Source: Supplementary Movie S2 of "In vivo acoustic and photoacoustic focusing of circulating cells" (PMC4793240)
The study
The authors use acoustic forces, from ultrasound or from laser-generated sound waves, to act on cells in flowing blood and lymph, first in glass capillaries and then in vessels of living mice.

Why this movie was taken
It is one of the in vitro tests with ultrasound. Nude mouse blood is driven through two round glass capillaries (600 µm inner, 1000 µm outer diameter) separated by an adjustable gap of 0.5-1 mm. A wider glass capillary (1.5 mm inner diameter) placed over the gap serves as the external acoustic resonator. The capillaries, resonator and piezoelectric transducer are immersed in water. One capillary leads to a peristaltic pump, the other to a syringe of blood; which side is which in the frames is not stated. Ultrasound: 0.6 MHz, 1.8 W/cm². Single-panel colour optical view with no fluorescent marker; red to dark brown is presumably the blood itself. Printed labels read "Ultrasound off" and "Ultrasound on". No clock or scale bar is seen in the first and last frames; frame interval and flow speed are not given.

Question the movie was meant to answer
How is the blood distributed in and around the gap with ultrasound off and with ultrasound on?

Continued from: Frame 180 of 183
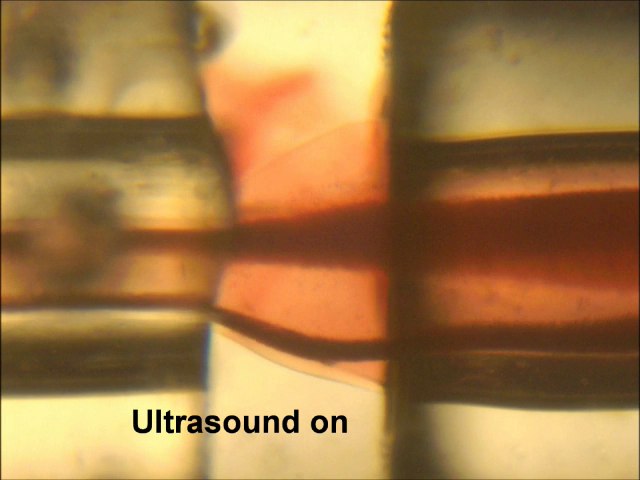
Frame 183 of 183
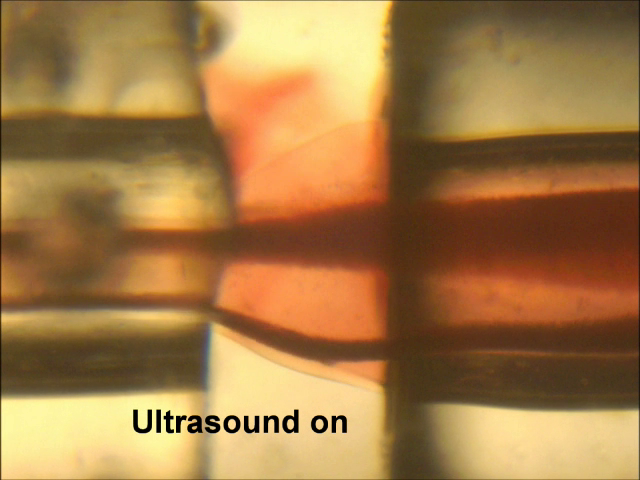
With the ultrasound still on, the blood did not visibly change over these last frames. The red cells keep their two-strand layout: the central stream still tapers from about half the supply lumen to a thin column in the receiving capillary, the second strand stays near the lower wall, and the opposite plume neither grows nor clears. This is one held still, so it cannot show whether the layout is steady.

The movie therefore ends with cells more confined than in the broad, opaque core without sound, but with tinted fluid still around the strands and some spilled blood outside them. Acoustic force may help keep cells and plasma apart. However, the strongest taper lies where blood enters the receiving capillary, so surrounding fluid drawn in as a sheath could produce much of it. The hidden onset and the narrowing seen without sound leave the acoustic contribution unresolved.

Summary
Mouse red cells cross an unwalled gap between two capillaries, where only flow, and possibly acoustic force, can hold them together. No clock is shown, so times are frame numbers. The movie is a series of held stills, some replayed. With ultrasound off (frames 1-72), the cells formed an opaque core, bulging nearly to the capillaries' outer width and flanked by tinted fluid. From frame 13, dilute blood leaked sideways in growing tongues. At frame 36 the core narrowed to about lumen width in the gap. Frames 42-71 replay 13-41, so this leak and narrowing were seen once. At frame 72, still without sound, the column in the probable receiving capillary was a little under half the lumen wide.

From frame 73, after a cut, cells ran in separate strands with ultrasound on. They packed into a knot at the receiving mouth (frames 87-101), which then largely cleared. From 106, probably after skipped time, a central stream and a thinner strand near the lower wall crossed the gap. Spill below the strand faded (106-118), then more cells arrived (122). Frames 140-174 replay 106-139; two new stills close the movie with the same layout.

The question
The movie answers this partly. It describes the distribution clearly: with ultrasound off, cells fill the gap as one broad, opaque core with leaked tongues (frames 1, 30); with it on, they occupy a tapering central stream and an off-axis strand, with tinted fluid around them and a smaller spill (139, 183). Early strands and the knot (73-101) show that this layout was not immediate.

It does not establish that sound caused the difference. A cut hides the onset, the capillaries sit differently, the core also narrowed without sound (36, 72), and flow and cell concentration may differ. Because of the replays, neither a pump cycle nor a return to the unfocused form was shown. Focusing and leak control were incomplete. In the paper's Movie S1, sparse cells in one capillary gather onto a single line under the sound-on label in an unchanged view, a cleaner comparison than this one.

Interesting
1. Cells form separate strands, already visible within the supply capillary (frames 78, 139), closer together than the 1.25 mm half-wavelength, although standing-wave bands are expected half a wavelength apart (PMC7463700). Complex resonator modes, streaming, settling or uneven supply could explain this. The strands are clear; an acoustic cause is uncertain. In a 0.7 mm capillary near 1.15 MHz, plasma clearing worked best at haematocrits of 9% or less (PMC7463700), so cell concentration matters. Switching sound repeatedly at constant flow and haematocrit, with the capillary rotated about its axis, would separate these causes.

2. Translucent tinted fluid surrounds the cells with and without sound (frames 1, 183). It could be dilute cells or haemoglobin released from damaged cells; the movie cannot distinguish them. Its presence in frame 1 means that the sound shown later is not needed to produce it, but standing waves well below 1 MHz have been linked to cavitation (PMC7219585), so added damage is worth testing. Collecting the fluid, spinning out cells and measuring free haemoglobin, with pump-only and sound-only controls, would test haemolysis.

3. A grainy strand and dense knot appear around frames 87-101, and the knot later largely disappears. This could be reversible red-cell aggregation, trapping or simple crowding. Aggregation is only a guess. Continuous high-speed, high-magnification imaging could resolve it, comparing plasma with a non-aggregating buffer at matched haematocrit, with sound on and off.

